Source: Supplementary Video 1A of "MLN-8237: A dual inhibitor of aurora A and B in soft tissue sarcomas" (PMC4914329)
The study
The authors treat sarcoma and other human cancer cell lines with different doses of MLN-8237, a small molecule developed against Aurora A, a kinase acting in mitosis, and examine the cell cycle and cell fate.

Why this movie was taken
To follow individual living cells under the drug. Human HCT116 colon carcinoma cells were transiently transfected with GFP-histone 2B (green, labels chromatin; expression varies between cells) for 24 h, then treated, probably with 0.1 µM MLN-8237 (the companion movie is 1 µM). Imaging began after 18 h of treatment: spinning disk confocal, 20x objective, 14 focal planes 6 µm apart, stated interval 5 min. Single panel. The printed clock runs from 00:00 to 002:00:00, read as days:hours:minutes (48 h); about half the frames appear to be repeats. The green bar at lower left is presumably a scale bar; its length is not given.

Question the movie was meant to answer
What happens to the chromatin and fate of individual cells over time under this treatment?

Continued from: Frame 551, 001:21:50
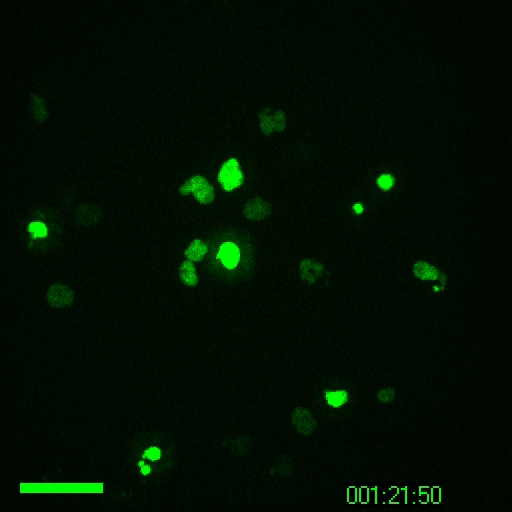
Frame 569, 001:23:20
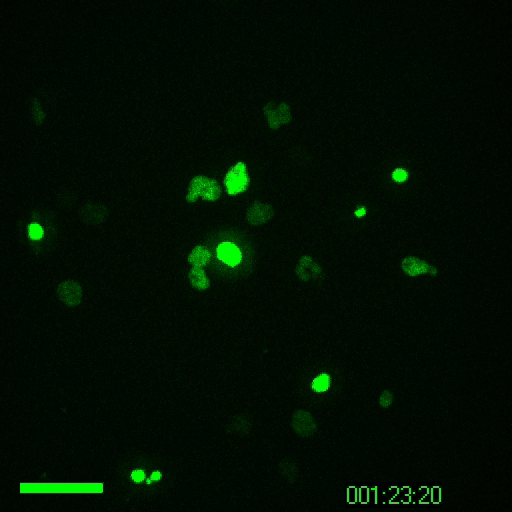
The lower-right cell is now more likely dying than arrested in mitosis. About five hours after its spikes appeared, its chromatin loses the flat-topped wedge shape and contracts into a small, almost smooth oval by 23:20, with no plate or segregation. Arrested chromosomes can clump, but steady shrinkage and loss of projections favour pyknosis; turning of a rounded, loosely attached cell may explain part of the change.

The mid-left nucleus stays one large oval. The small projection seen earlier retracts and no fragments follow, which fits a reversible bleb on a surviving nucleus.

The lone nucleus moves away from the bright speck, which fades and drops behind by 22:50 and is gone by 23:20, while the dim bud stays attached. The speck was therefore debris, not the tethered micronucleus I suggested. The lower-left apoptotic bodies rearrange without clear further breakup, and the far-left mass rounds off. The ring-shaped nucleus keeps its hole and the lobed nuclei keep flexing, so those cells probably survive in interphase.

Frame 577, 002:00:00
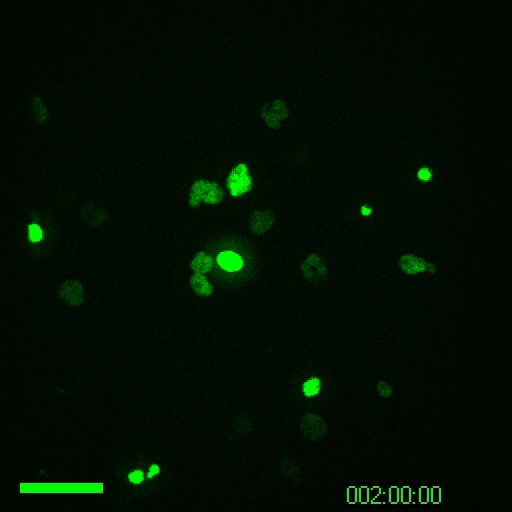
The cells reach the end of the recording, 48 h in, without one clear bipolar division. In this last interval they change little. The mid-left nucleus turns but stays one smooth oval, some 2.7 times the area of the bar it formed at 20:00 on day one, with a halo that stayed strong through day two. A tiny point appears and vanishes by 23:45, with no arms, plate or fragments. A living, undivided interphase nucleus after slippage fits better than arrest or pyknosis, although saturation hides its texture.

The lower-right chromatin stays compact but becomes more angular again, weakening my reading of steady smoothing; death remains likelier but unproven. The apoptotic bodies at lower left shift against each other. One small round pyknotic body at right drifts well beyond its neighbours, as expected of a detached dead cell.

The lobed, budded and ring-shaped nuclei persist. Overall, the fates seen fit Aurora inhibition: failed segregation, misshapen interphase nuclei and some deaths. Without an untreated control, with few labelled cells and an uncertain dose, that cause remains an inference.

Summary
Dividing cells condense their copied chromosomes, attach them to a two-poled spindle and pull them into two equal nuclei. Aurora A helps build the poles; Aurora B corrects attachments and supports cytokinesis. MLN-8237 should weaken the first and, at higher doses, the second. In 48 h, beginning 18 h into treatment, I saw no clear plate followed by equal separation. Instead, at least five cells condensed for about two hours or more and then spread into single nuclei, probably by mitotic slippage: one mid-left (06:15–08:15), two below the upper group (11:55–14:15 and 12:30–14:10), one near the bottom edge (08:40–10:50) and one at lower right (about 08:45–16:15). The brightest mid-left chromatin was compact from about 17:20 to 20:40, then enlarged without dividing. Lobed, budded and ring-shaped nuclei persisted for hours, so those cells probably survived. Other cells probably died: two near 001:06:10–07:00, and the lower-left one, which fragmented apoptotically at 001:19:20–19:55. The far-left cell dimmed by about 22:30, but a body reappeared there from 001:05:50, so focus loss, not death, may explain its disappearance. The lower-right chromatin that turned spiky at 001:18:35 later compacted without segregating.

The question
The movie answers this partly. It shows repeated condensation without separation (06:15–20:40), stable misshapen nuclei (001:00:20, 002:00:00) and apoptotic fragmentation (001:19:20–20:30). Slippage is probable in several cells; day-long mitotic arrest is not supported. In U2OS cells, 250 nM MLN-8237 likewise gave 150–200 min of prometaphase, then no segregation, largely ascribed to added Aurora B inhibition [PMC4171625], so these failures need not come from Aurora A alone. Nuclear size does not measure ploidy, and unlabelled spindles and membranes leave binucleation undecided. Few labelled cells, crowding, cells drifting through focus, no untreated control and an uncertain dose prevent fate frequencies.

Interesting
1. The brightest mid-left nucleus grew to about 2.7 times the area of its bar and its halo rose about fourfold (20:00 to 002:00:00). It probably slipped into interphase and kept making GFP-histone; transfected plasmids are expressed only after mitosis in HeLa and U2OS cells [PMC8776997]. Saturation exaggerates the growth. Confidence: moderate. Test: unsaturated imaging with phospho-histone H3, lamin and a viability dye.

2. The dim upper nucleus condensed at 12:30–14:10, became lobed and reached about three times its earlier area by 001:12:00. Slipped cells may re-form lobed envelopes and grow, perhaps while copying DNA again. Confidence: fairly high for growth, low for DNA replication. Test: EdU labelling and DNA content after live imaging.

3. The lone cell's nuclear bud extends, withdraws and re-forms as the cell moves (001:08:50–002:00:00). Cytoskeletal forces may deform a weak, continuous nuclear envelope. Confidence: fairly high for reversibility, low for cause. Test: lamin and actin imaging, with myosin or microtubule inhibition.

